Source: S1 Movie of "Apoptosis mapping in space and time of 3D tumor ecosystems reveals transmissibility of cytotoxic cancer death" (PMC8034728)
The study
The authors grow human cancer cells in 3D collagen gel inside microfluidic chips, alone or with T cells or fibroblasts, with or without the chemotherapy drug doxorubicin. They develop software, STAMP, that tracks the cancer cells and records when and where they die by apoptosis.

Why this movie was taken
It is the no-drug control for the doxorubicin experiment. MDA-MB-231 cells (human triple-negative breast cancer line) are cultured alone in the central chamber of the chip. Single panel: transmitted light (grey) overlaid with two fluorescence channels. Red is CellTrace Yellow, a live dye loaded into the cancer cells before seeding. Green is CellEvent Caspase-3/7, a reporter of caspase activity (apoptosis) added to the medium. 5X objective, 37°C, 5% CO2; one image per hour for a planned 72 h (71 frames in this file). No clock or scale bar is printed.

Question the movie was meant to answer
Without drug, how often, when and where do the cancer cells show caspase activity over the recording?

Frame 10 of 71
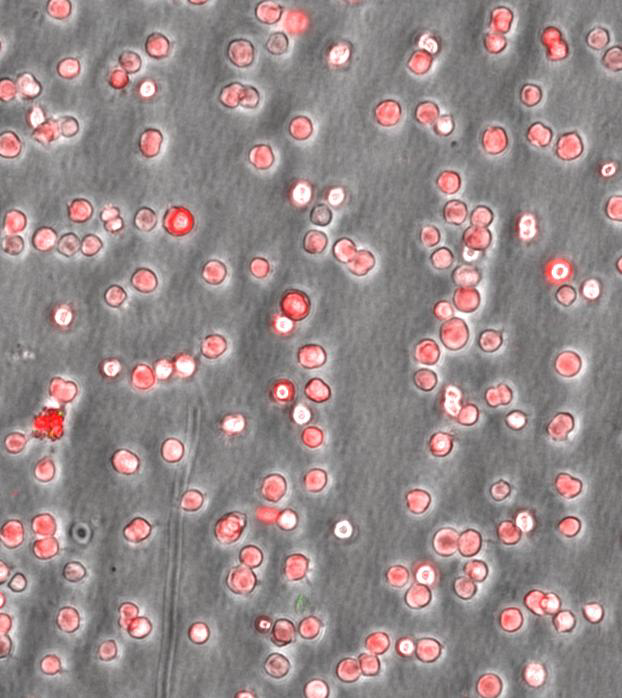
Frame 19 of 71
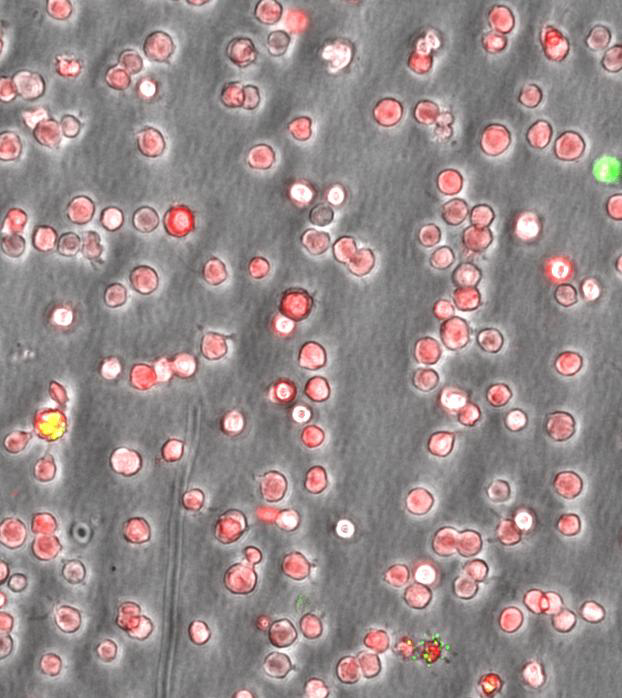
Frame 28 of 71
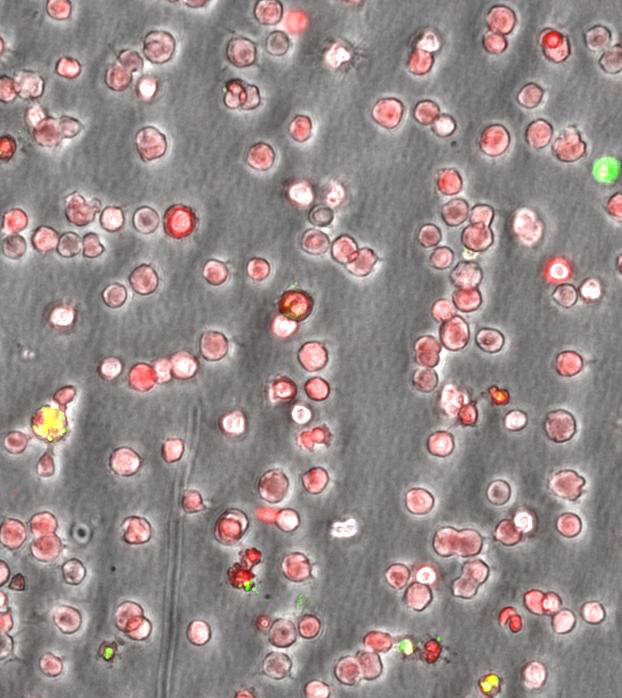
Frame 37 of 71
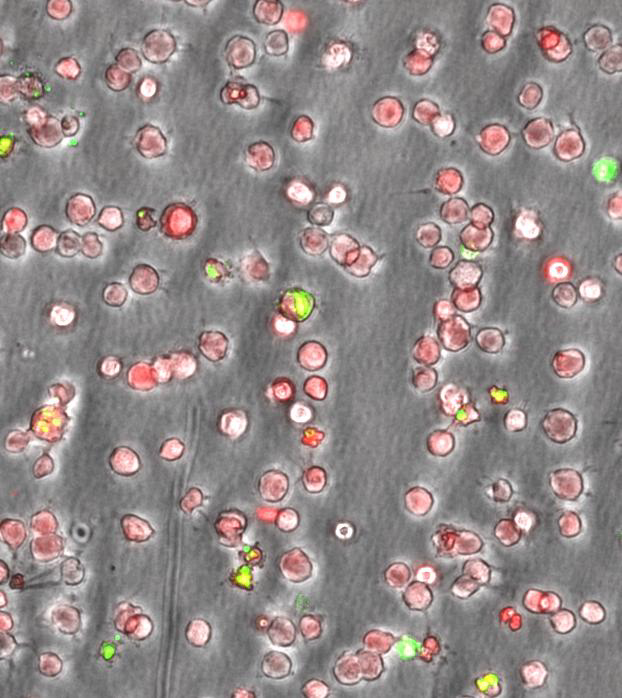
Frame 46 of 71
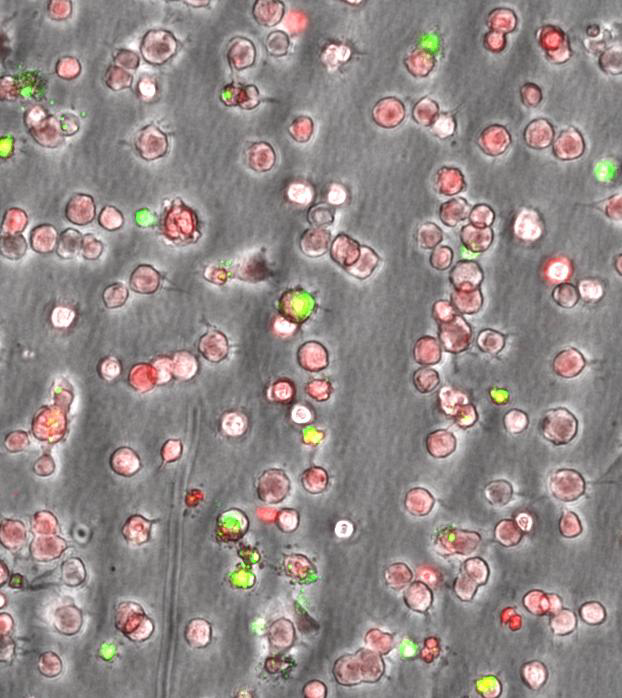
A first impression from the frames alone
Both neighbours of the first corpse elongate toward it, and CellEvent specks later appear in or over them. Seen: the neighbours are round when the big cell collapses (frames 7-9). By about frames 15-19 the upper one is a spindle and the lower one tapers, each with its narrow end on the corpse. They are among the first elongated cells in a field that is still mostly round. A CellEvent speck then lies on the upper neighbour from about frame 41 to 51 and is gone by 53. The lower neighbour carries a faint yellowish tint at frames 67-71, while neither collapses. Established: non-professional phagocytes, including tumour cells, can take up apoptotic bodies. Inference: the neighbours may be pulling on or eating the corpse, which would put caspase signal in living cells and could confuse a death counter. Passive adhesion, being pulled by the shrinking corpse, overlap in depth or weak caspase activity in the neighbours themselves would look similar.

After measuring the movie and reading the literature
Three cells reach toward a dead neighbour
After one very large cancer cell died in an untreated 3D culture, three cells beside it stretched toward the remains and green death-reporter specks later appeared on two of them without their dying, which suggests but does not prove that they were eating it.

What cannot be settled comes first: the movie is 5X widefield, has no z-stacks and uses one dye for all cancer cells, so no frame can show that anything is inside a neighbour or whose membrane surrounds the corpse. Two indirect tests came out against a special event. The corpse loses its caspase reporter almost completely, but so do 8 of 21 MDA-MB-231 objects followed for 30 h, this one included. The shrinkage of two neighbours looks striking, but 3.7% of four-hour cell pairs show as much in the same segmentation.

The observation itself holds. A very large cell becomes bilobed, blebs and is in fragments by frames 8-15, with CellEvent from about frame 9. Three of three neighbours, not two, narrow toward it and stay extended for hours. Two of them did not touch it at first, and the upper body was already bilobed before it became a spindle. Near this corpse 13 of 13 detected tips pointed at it, but nearly all are repeated views of one cell.

Specks appear on two of the three. One bead lies between the corpse and the upper neighbour at frames 35-39, sits on or in that neighbour at 40-49, and is gone by 53. Another leaves the corpse base and is in the lower stalk at 49-52; the late tint there is near the detection limit. Neither neighbour collapses. Meanwhile the ragged corpse gains a smooth, round outline of about its original size, keeping its red dye like the rest of the field.

Engulfment by neighbours remains the best single explanation, at about 45%. Recovery of the giant cell, secondary necrosis with loss of reporter, and simple adhesion or overlap stay open. One case in the fibroblast co-culture (S5) visibly shows a faintly red cell wrapping a corpse that is then green inside; a yellow-green body is still there at frame 69, so even there clearance is incomplete. Across S2, S3 and S5, 3 of 18 inspected crops are candidates, one of them clear; the crops were not chosen blind. In S1, 1 of 16 inspected corpses has several neighbours reaching in, and elsewhere isolated cells do not point at corpses (13 of 141).

The source paper's text and Figs 2, 5 and 6 do not report it. Tumour cells engulfing tumour cells on live imaging is known, with far better proof, in PMC9632905. What is left is one suggestive example and a caution about caspase-positive specks on living cells.

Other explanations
(a) Recovery (anastasis) of the giant cell itself, about 20%. For: same size, border restored, red kept, green lost. Against: about 8 h of full fragmentation and strong caspase signal.
(b) Secondary necrosis, swelling and loss of reporter, about 20%. For: swelling while green is bright; reporter loss is common, including without a visible engulfer, e.g. S3 (305,630). Against: red does not leave faster than in the field.
(c) Pulling or adhesion, with specks merely stuck to or lying over neighbours, about 15%. For: tips begin at f8 as the corpse shrinks; no z information. Against: lower and left were not visibly attached at first; one bead moves with the upper cell for about 10 h.
(d) Weak caspase activity in the neighbours: unlikely; the specks are discrete, come from the corpse side and vanish without collapse.
(e) Division or two overlapping cells in the upper and lower bodies explains their bilobed shapes and size loss; compatible with any of the above.

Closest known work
PMC9632905, opened at passages: live confocal imaging of doxorubicin-induced senescent MCF-7 and 4226 tumour cells overtopping, engulfing and digesting untreated tumour cells. Same: tumour cell engulfing tumour cell by time-lapse. Differs: senescent predators, labelled proliferating living prey, z-stacks that prove internalisation; here a spontaneous caspase-positive corpse in 3D collagen, no drug, no proof of internalisation. Abstracts only, not opened: PMC6695441 (non-professional phagocytosis; long known in cancer cells), PMC7864402 (living cells take up homotypic dead cells), PMC5505699 (mitotic entosis), PMC6400930 (epithelial stem cells engulf apoptotic bodies). PMC8034728 (source, opened) does not report it. Left as new: only the particular case, one corpse with three neighbours.

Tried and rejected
Green loss as evidence of engulfment: rejected after time matching (8 of 21 objects at or below 5% at +30 h). Neighbour mass loss as strong evidence: weakened, since 92 of 2,488 pairs show it. General corpse-directed protrusion: not supported, 9% against 25%. Whole-field watershed tips: false tips in touching cells, 34 of 140 already at f1. First disc series: neighbour positions about 10 px off, lower-cell values not used. Two other S1 cells lost their green: (215,272) has a neighbour spreading onto it, (72,128) may simply have survived blebbing.

